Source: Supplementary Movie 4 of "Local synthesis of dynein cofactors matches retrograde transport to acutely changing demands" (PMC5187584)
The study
The authors grow embryonic rat dorsal root ganglion (DRG) neurons in microfluidic chambers that separate distal axons from cell bodies, change nerve growth factor (NGF) on the axons only, and test whether protein synthesis in axons plays a part in cargo transport.

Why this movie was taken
It is one of a set comparing NGF levels with and without protein synthesis inhibitors. After 3 days, axons were kept in 5 ng/ml NGF for 24 h, pretreated with emetine (protein synthesis inhibitor) for 2 h, then given medium without NGF plus LysoTracker Green for 15 min before imaging. LysoTracker labels acidic organelles, in axons mainly late endosomes and autophagosomes. The single panel shows a field of live axons; colours appear to be an intensity scale (dark blue low, green to yellow-white high). One image every 13 s for about 4 min, 19 frames. No scale bar or clock; the direction of the cell bodies is not marked.

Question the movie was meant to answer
How do LysoTracker-positive particles behave in axons without NGF when protein synthesis is inhibited: which move, which stay still, and in which directions?

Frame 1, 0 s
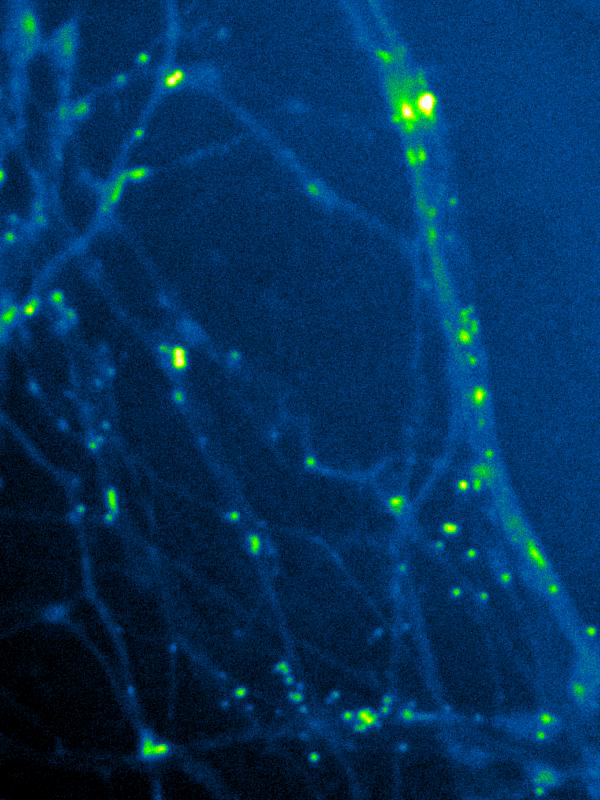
These are living distal axons of DRG sensory neurons, cut off from their cell bodies by the chamber, some bundled into a thick fascicle and others forming a finer, branching mesh. Inside each axon, microtubules serve as tracks: in axons generally, dynein carries late endosomes and autophagosomes toward the soma, maturing and acidifying on the way, while kinesins pull outward. Organelles with opposing or weakly engaged motors pause or jitter. LysoTracker becomes protonated and trapped in the acidic lumen, so each punctum marks one acidic organelle or a tight group.

NGF normally sustains these axons through TrkA. Its removal is a stress signal that could change what must be carried home, and axons can translate local mRNAs in response. Emetine blocks ribosome elongation, so the test is whether transport after NGF loss works with only the proteins already present.

At this point the axons are still continuous, without widespread fragmentation, and their organelles still hold acid. Puncta dot the thin axons and gather at branch points, crossings and swellings, with the strongest cluster in the fascicle. Those clusters may be stalled cargo or simply overlapping axons. One frame cannot show movement, and with the soma side unmarked, retrograde cannot yet be told from anterograde.

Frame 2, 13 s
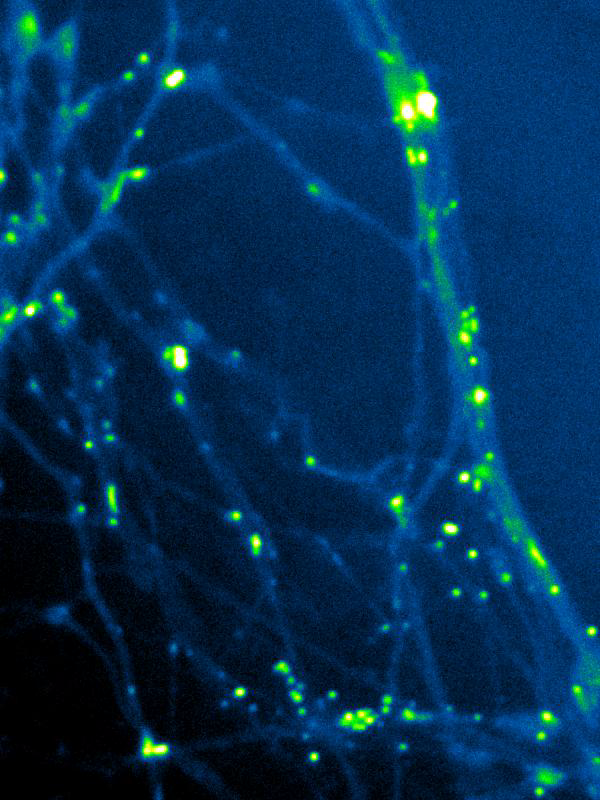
Most acidic organelles are not being carried anywhere over this interval. The bright puncta at branch points, the scattered ones beside the fascicle and most of those within it keep their positions to within about their own width. In axons generally, a motor-driven late endosome running at 0.5 to 1 µm/s would cover several micrometres in 13 s, so these organelles are probably paused, tethered, or held by motors that are not pulling productively.

A few do shift. On the thin axon below the central bright cluster, a faint organelle moves a little under its own width away from that cluster. Above the tubular compartment in the mesh, an organelle leaves one neighbour and comes to rest beside another, one to two widths away. In the fascicle, a dim punctum disappears and a similar one appears about three widths nearer the upper bright cluster; if they are the same organelle, this is the fastest move here. A punctum in the side branch near the upper junction edges toward that junction.

Puncta brighten and look crisper while the background between axons falls, so better focus is likelier than new acidification. One interval cannot separate a pause from a lasting arrest, or a block by emetine from ordinary resting behaviour.

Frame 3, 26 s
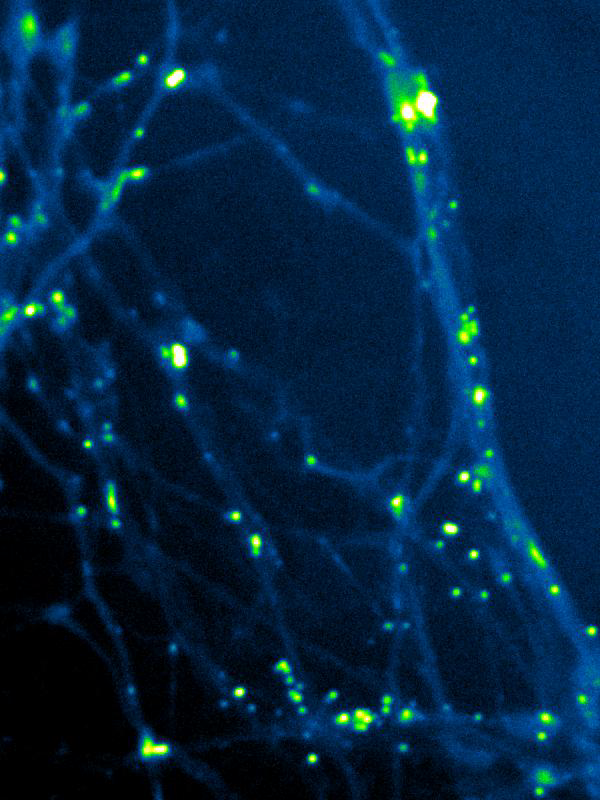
Most acidic organelles remain parked, but a few are already travelling. The puncta at junctions, the main groups in the fascicle and the scattered ones beside it hold position for a second interval, so many have stayed put for about 26 s. That favours pausing or tethering over a chance momentary stop, though it cannot say whether emetine is the cause.

On the thin axon below the central bright cluster, the faint organelle takes a second, longer step of about one width in the same direction, away from the cluster. At the lower end of the fascicle, a bright organelle moves one to two widths farther from the upper bright cluster. Higher in the fascicle, a dim organelle sits one to two widths back from where a similar one appeared 13 s before, so cargo there may be pulled both ways. In the side branch near the upper junction, one punctum stretches and shifts slightly away from the junction, again opposite to its earlier step. Two-way motion of this kind fits opposing or weakly engaged motors.

The fascicle's diffuse signal fades along with the background while puncta persist, so widespread loss of acidity is unlikely.

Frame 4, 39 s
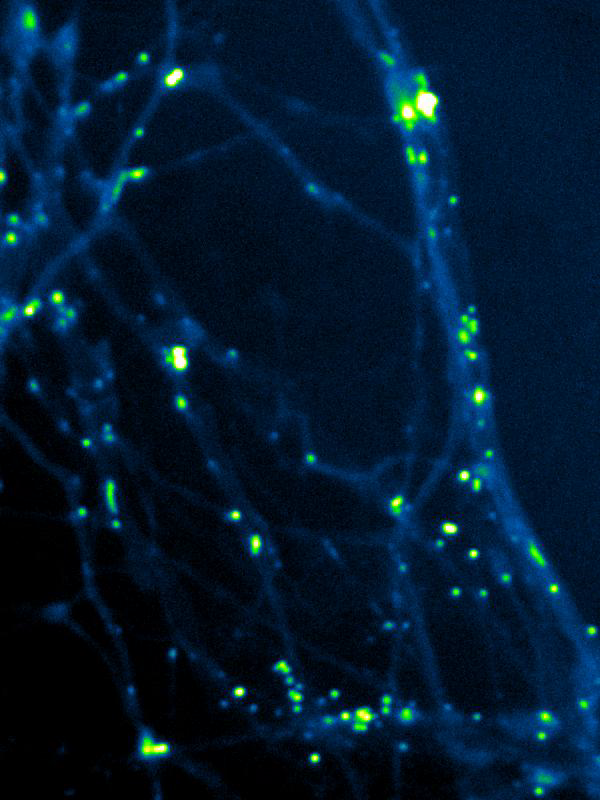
One axon is now carrying an acidic organelle slowly but persistently. On the thin axon below the central bright cluster, the faint organelle takes a third step of about its own width away from the cluster and has covered roughly three widths in 39 s. Three similar steps in one direction are hard to get from random jiggling, so a motor is probably pulling it on its track, well below the speed of an uninterrupted run. A bright parked organelle nearer the cluster has crept the same way by less than one width, so movement of the axon itself may contribute a little.

In the fascicle, the dim organelle that had stepped back moves nearly another width away from the upper bright cluster, and the organelle at the lower end advances about half a width. In the lower mesh, a dimmer member becomes visible beside the dense cluster.

Nearly all other cargo, including the junction clusters, the scattered puncta and the brightest fascicle groups, holds its place for about 39 s. A hold this long in many separate axons favours tethering or unproductive motors over chance pauses, though only a control without emetine could show the cause. Dimming at a few sites probably reflects focus.

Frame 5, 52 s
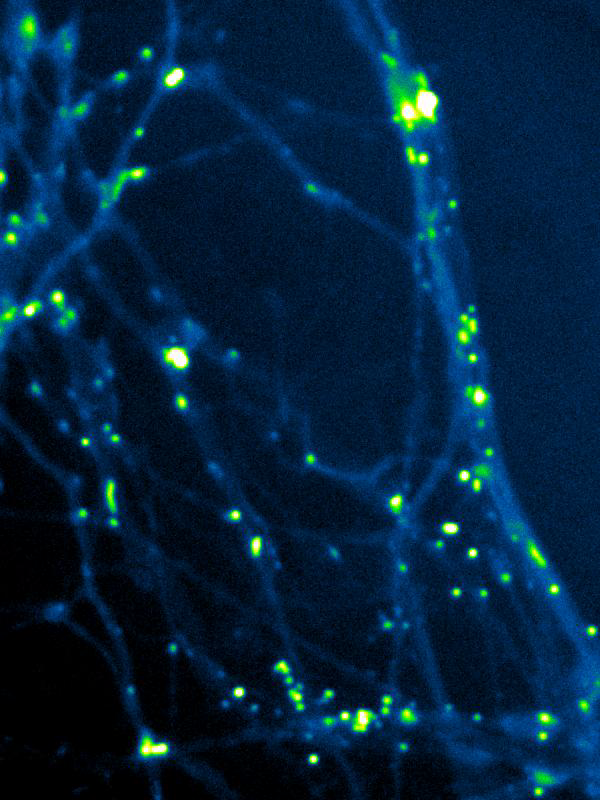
The slow run below the central bright cluster is ending: the faint organelle now advances less than half its width, after three steps of about one width each. Its motor has probably paused, detached or met opposition. Most other cargo has stayed in place for about 52 s.

Above the tubular compartment in the mesh, an oval signal resolves into two puncta as one member slides somewhat under its own width from the other. They were probably neighbouring organelles, though fission cannot be excluded. Just above the dense lower cluster, a small punctum shifts sideways by somewhat under its own width. The shifts do not share a direction while bright neighbours stay fixed, so stage drift cannot explain them. Weak or opposing motor pulls or confined jiggling could.

The long, narrow compartment keeps its position and shape, so it is probably a tubular organelle or a tight row of them rather than a mover blurred during exposure. In the fascicle, a faint punctum appears beside an established one at the side-branch junction, where none was visible 13 s before; it may have been carried in or come into focus.

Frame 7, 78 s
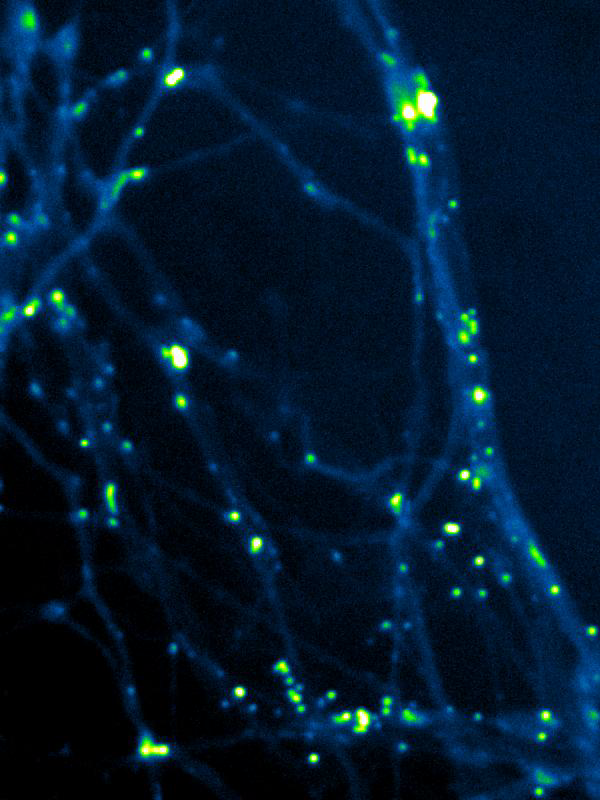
These axons can still carry some acidic organelles over several widths, and in both directions, though most cargo remains parked. The strongest candidate is on the thin axon leaving the fascicle just below the side-branch junction. A punctum detectable there midway through the interval lies about three widths farther from the junction 13 s later, although at this sampling its identity is uncertain. Close by, a dim organelle parked since the start disappears after 65 s and a similar one appears about four widths farther down the fascicle edge, so a long-parked organelle may have been picked up.

Higher in the fascicle, a dim organelle takes two short steps, each about half its width or more, the other way, toward the upper bright cluster. At the lower end, a bright organelle first advances one to two widths, then stops. In the mesh, one member of a close pair takes two successive steps away from its partner, the second longer. Among the scattered organelles beside the fascicle, one holds still and then steps about its own width.

Persistence along one path fits motors pulling on tracks better than random jiggling. Emetine therefore probably has not disabled every motor already present, but without a known soma side these moves cannot be assigned to dynein or kinesin.

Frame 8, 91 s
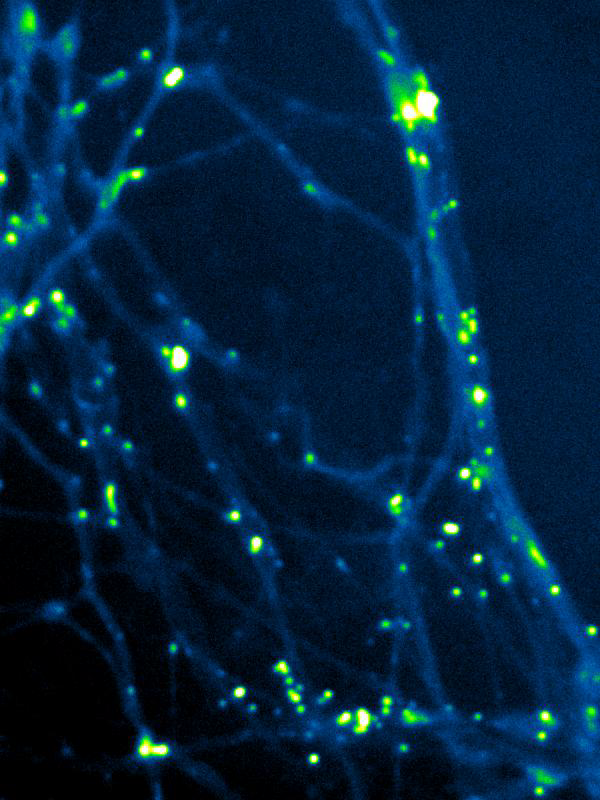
At least two of these organelles are being carried along sustained paths, in opposite directions along the fascicle and its branch, while nearly all the others hold in place. On the thin axon leaving the fascicle below the side-branch junction, the punctum moves another two to three of its own widths away from the junction, in the same direction as before. That strengthens the earlier, uncertain identification of a run. Two similar advances in a row are hard to get from random jiggling, so a motor is probably still stepping on its track without newly made protein.

In the upper fascicle, the dim organelle that had been stepping toward the upper bright cluster moves more than another width that way and comes to lie close beside a brighter parked one. Its direction has now held for several intervals, so it is probably motor-driven too. If axons in the fascicle share one polarity, opposite directions would imply dynein on one and kinesin on the other, but which is which remains unknown.

The tubular compartment and the puncta beside it now hold still, so the short progression there did not continue, and the organelle newly seen at the fascicle edge stays parked. Movement remains limited to a few organelles.

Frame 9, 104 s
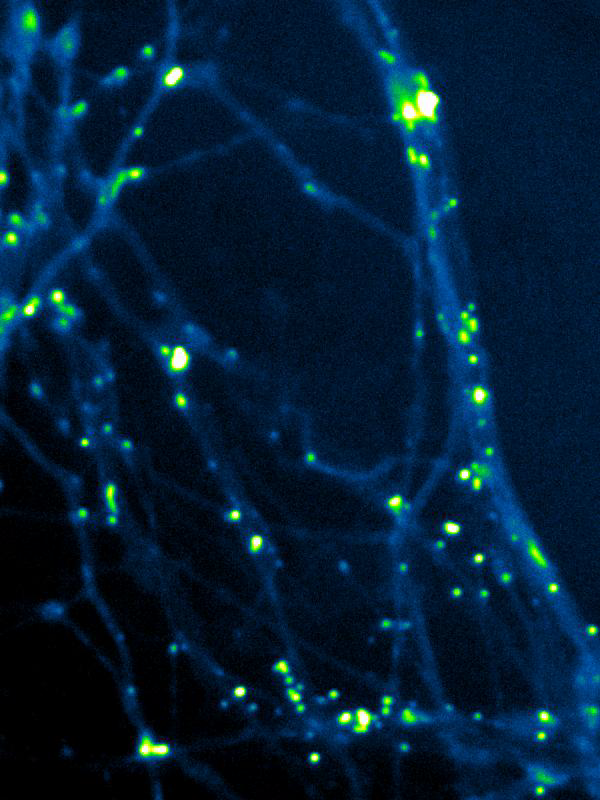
The motor-driven run continues but is slowing. On the thin axon leaving the fascicle below the side-branch junction, the acidic organelle advances a third time in the same direction, by somewhat under two of its widths, after steps of about three and then two to three. If its width is roughly a micrometre, as is typical for such puncta, it has averaged about 0.2 µm/s, well below an uninterrupted dynein or kinesin run, so it probably alternates pulls with unseen pauses.

In the upper fascicle, the organelle that had been moving the other way now stops beside the brighter parked one. Elsewhere, two neighbouring organelles on the fine axon near the upper junction each shift less than about one width along the line joining them, in the same direction, while the next punctum on that line stays put. Short motor steps or local axon movement could explain this. In the lower mesh, an elongated signal resolves into a brighter and a dimmer organelle that have slid slightly apart. The tubular compartment and most cargo remain parked.

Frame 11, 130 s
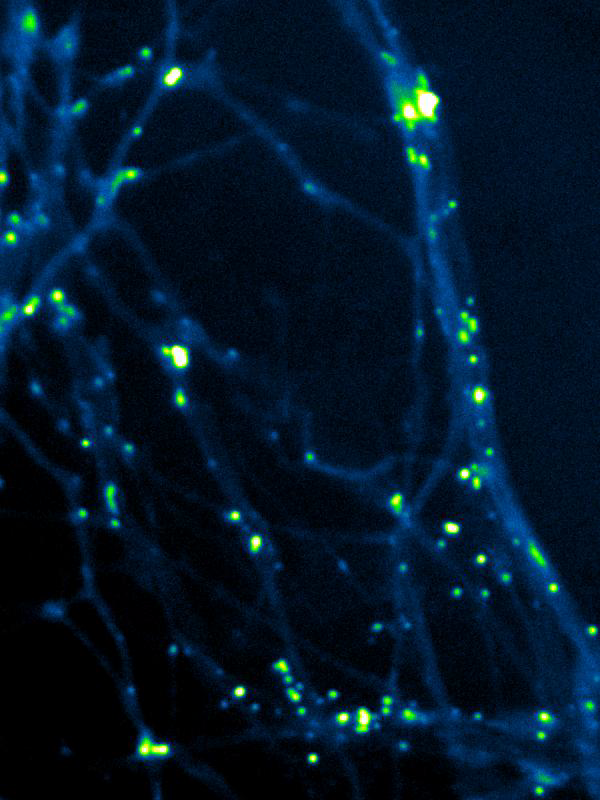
The motor-driven run has stalled: the acidic organelle on the thin axon below the side-branch junction now holds within its own width across both intervals, after three advances. The pull therefore seems intermittent, with the motor probably detached, opposed or blocked, though a pause cannot be told from a lasting stop.

Other organelles still take brief steps. In the mid-fascicle cluster, one shifts about its own width toward the bright upper cluster, then stops while its neighbours stay put. Above the lower mesh, one member of a pair steps away from its partner and then rests. Near the tubular compartment, a small organelle moves about a width along its axon, then partly returns, as opposing motors or confined jiggling would produce.

Without newly made protein, these axons still allow movement, but it rarely becomes sustained transport here. Whether emetine or NGF loss limits it requires the other conditions.

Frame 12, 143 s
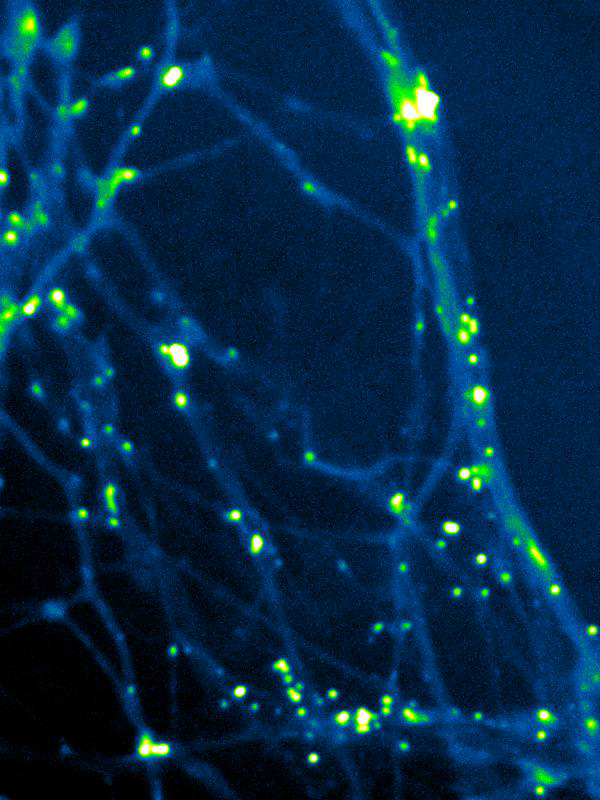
These axons still hold nearly all their acidic organelles in place, now for well over two minutes, with only occasional movement. The clearest candidate mover is at the lower end of the fascicle, where an acidic organelle now lies about two widths farther along, away from the bright upper cluster. A motor stepping along a microtubule could produce this, but two neighbouring organelles changing in brightness could look the same.

The organelle that made the earlier run below the side-branch junction edges back toward that junction by roughly half its width. This is too small to count as a reversal, and fits cargo held by opposed or weakly engaged motors, or passive jiggling.

The tubular compartment, its neighbours and the lower-mesh clusters stay parked. Axons, puncta and the cell-free background all brighten together, so the stronger LysoTracker signal probably reflects imaging conditions rather than new acidification.

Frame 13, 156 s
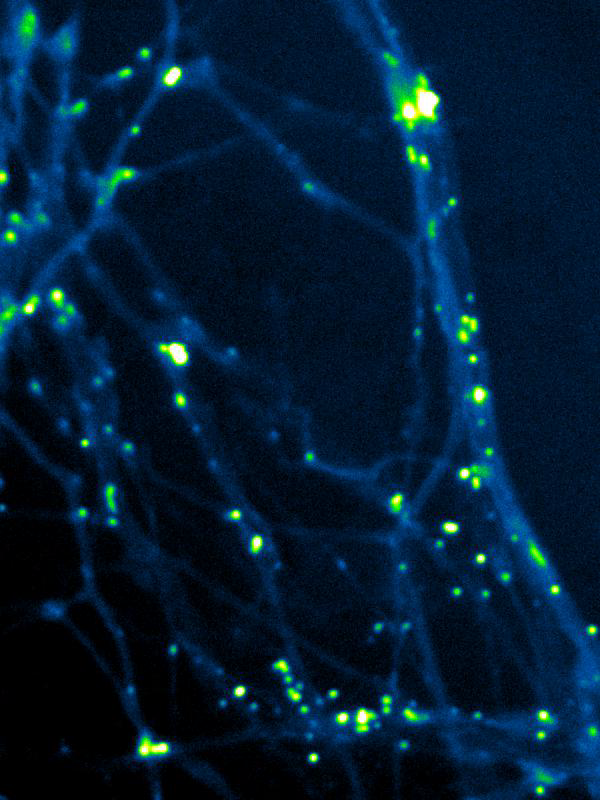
Two acidic organelles that moved earlier are still travelling the same way, so their motors probably remain engaged part of the time. At the lower end of the fascicle, the candidate mover lies about one width farther from the bright upper cluster. A second advance makes real movement likelier than two neighbours trading brightness. On the thin axon below the side-branch junction, the stalled organelle shifts by slightly less than its width away from the junction, cancelling its small step back.

New cargo also comes into view. On the axon below the central bright cluster, a dim punctum appears between the bright parked organelle next to that cluster and the faint one that crept down this axon earlier and then stopped. Nothing was visible there 13 s before, so it has probably been carried in, although one frame cannot show its direction. At the left edge, another punctum appears on a fine axon, perhaps from outside the field.

The tubular compartment and nearly all other cargo stay parked. Axons, puncta and background dim together, reversing the last brightening, so the organelles have probably not changed acidity.

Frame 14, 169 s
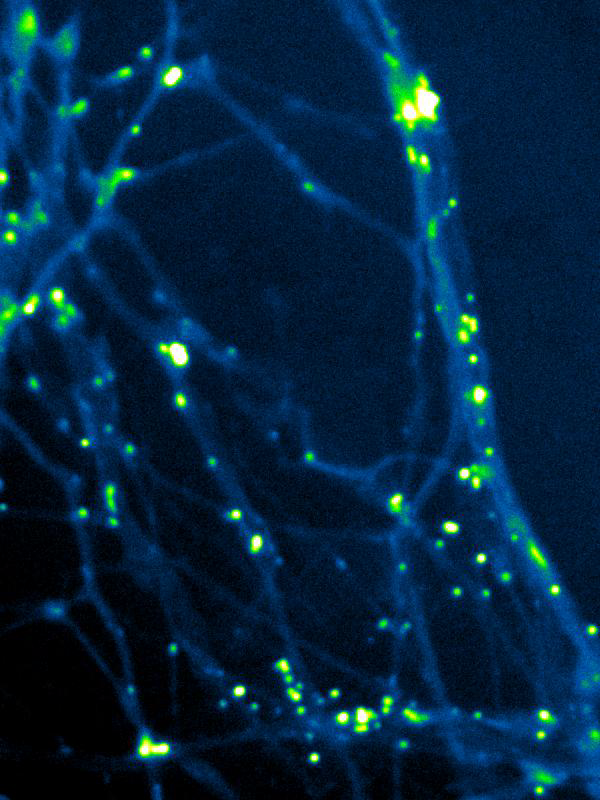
A new run is under way on the axon below the central bright cluster. The dim punctum that had just appeared there is gone from its place, and the faint resident four to five widths farther from the cluster becomes several times brighter, much more than its neighbours do. The simplest reading is that one organelle has been carried down onto the resident and overlaps it. The combined signal is more than the two had separately, so better focus may add to it, and further acidification cannot be excluded. A step of this length in 13 s needs a motor, working with protein already made.

Most other organelles stay parked, now for nearly three minutes. Above the lower mesh, one organelle of a close pair moves more than half its width toward its partner, which barely changes position, so a weakly engaged motor or confined jiggling could explain it.

At the lower end of the fascicle, the earlier mover edges about half a width farther in its direction, and the runner below the side-branch junction shifts only slightly outward. The punctum newly seen at the left edge stays near the border, so this interval does not support its continued transport into the field.

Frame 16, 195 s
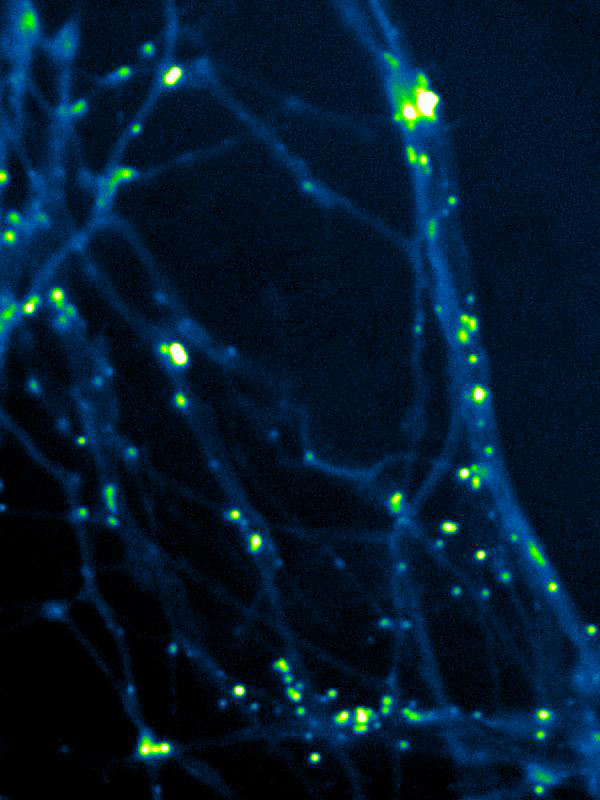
The run on the axon below the central bright cluster continues. By 182 s the brightened resident has faded back to its earlier level, and a dim punctum appears five to six widths farther from the cluster, just short of a bright parked organelle. By 195 s, a similar one lies about three widths on, beyond it. This is probably the single organelle that had overlapped the resident, now moving on and leaving the resident behind.

A motor is probably pulling it fairly persistently, without newly made protein. It passes the parked organelle, which does not budge, so tracks there are not simply blocked; it may use another microtubule or a neighbouring axon. Dynein and kinesin remain indistinguishable.

Above the tubular compartment, the organelle whose partner had earlier stepped away loses most of its LysoTracker signal without moving, while puncta elsewhere keep most of theirs. It may be losing acidity or have slipped out of focus. The runner below the side-branch junction slips back a little under one width, while nearly all other cargo stays parked. General dimming includes the background, so acidity has probably not fallen elsewhere.

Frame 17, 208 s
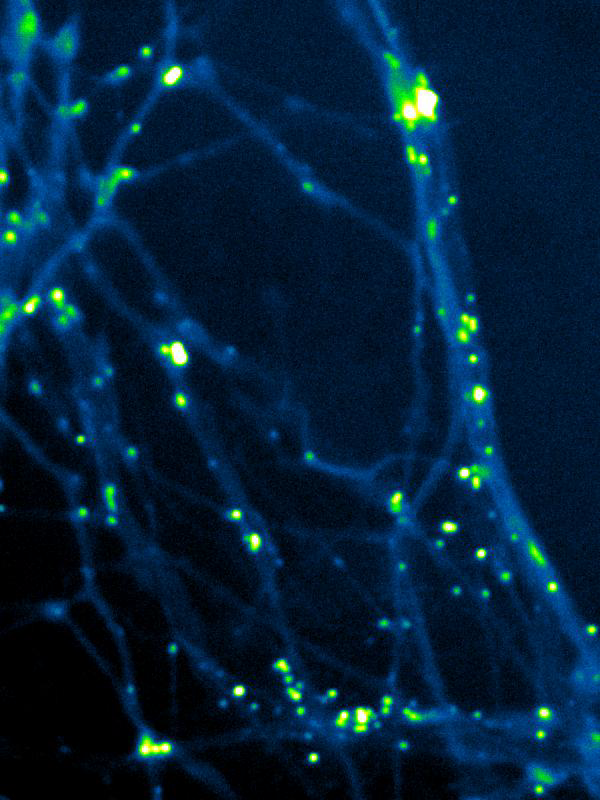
The run on the axon below the central bright cluster continues at a slower pace. The dim acidic organelle that had passed one bright parked organelle leaves the gap beyond it and probably now lies against the next, which has gained a shoulder on the side facing the cluster. That advance is about two widths, against about three in the interval before and five to six before that, so the motor is still pulling but probably with more interruptions or load. Docking or fusion at this second organelle, as happens between autophagosomes and endolysosomes elsewhere, is possible, but simple overlap looks the same at this resolution.

On a fine axon leading into the lower mesh, a faint organelle shifts about two widths along its axon in roughly the same direction, which probably reflects motor pulling, though its weak signal makes its identity uncertain. The runner below the side-branch junction holds still, as do the tubular compartment and nearly all other cargo. Axons without new protein thus still move a few organelles intermittently, while most remain arrested.

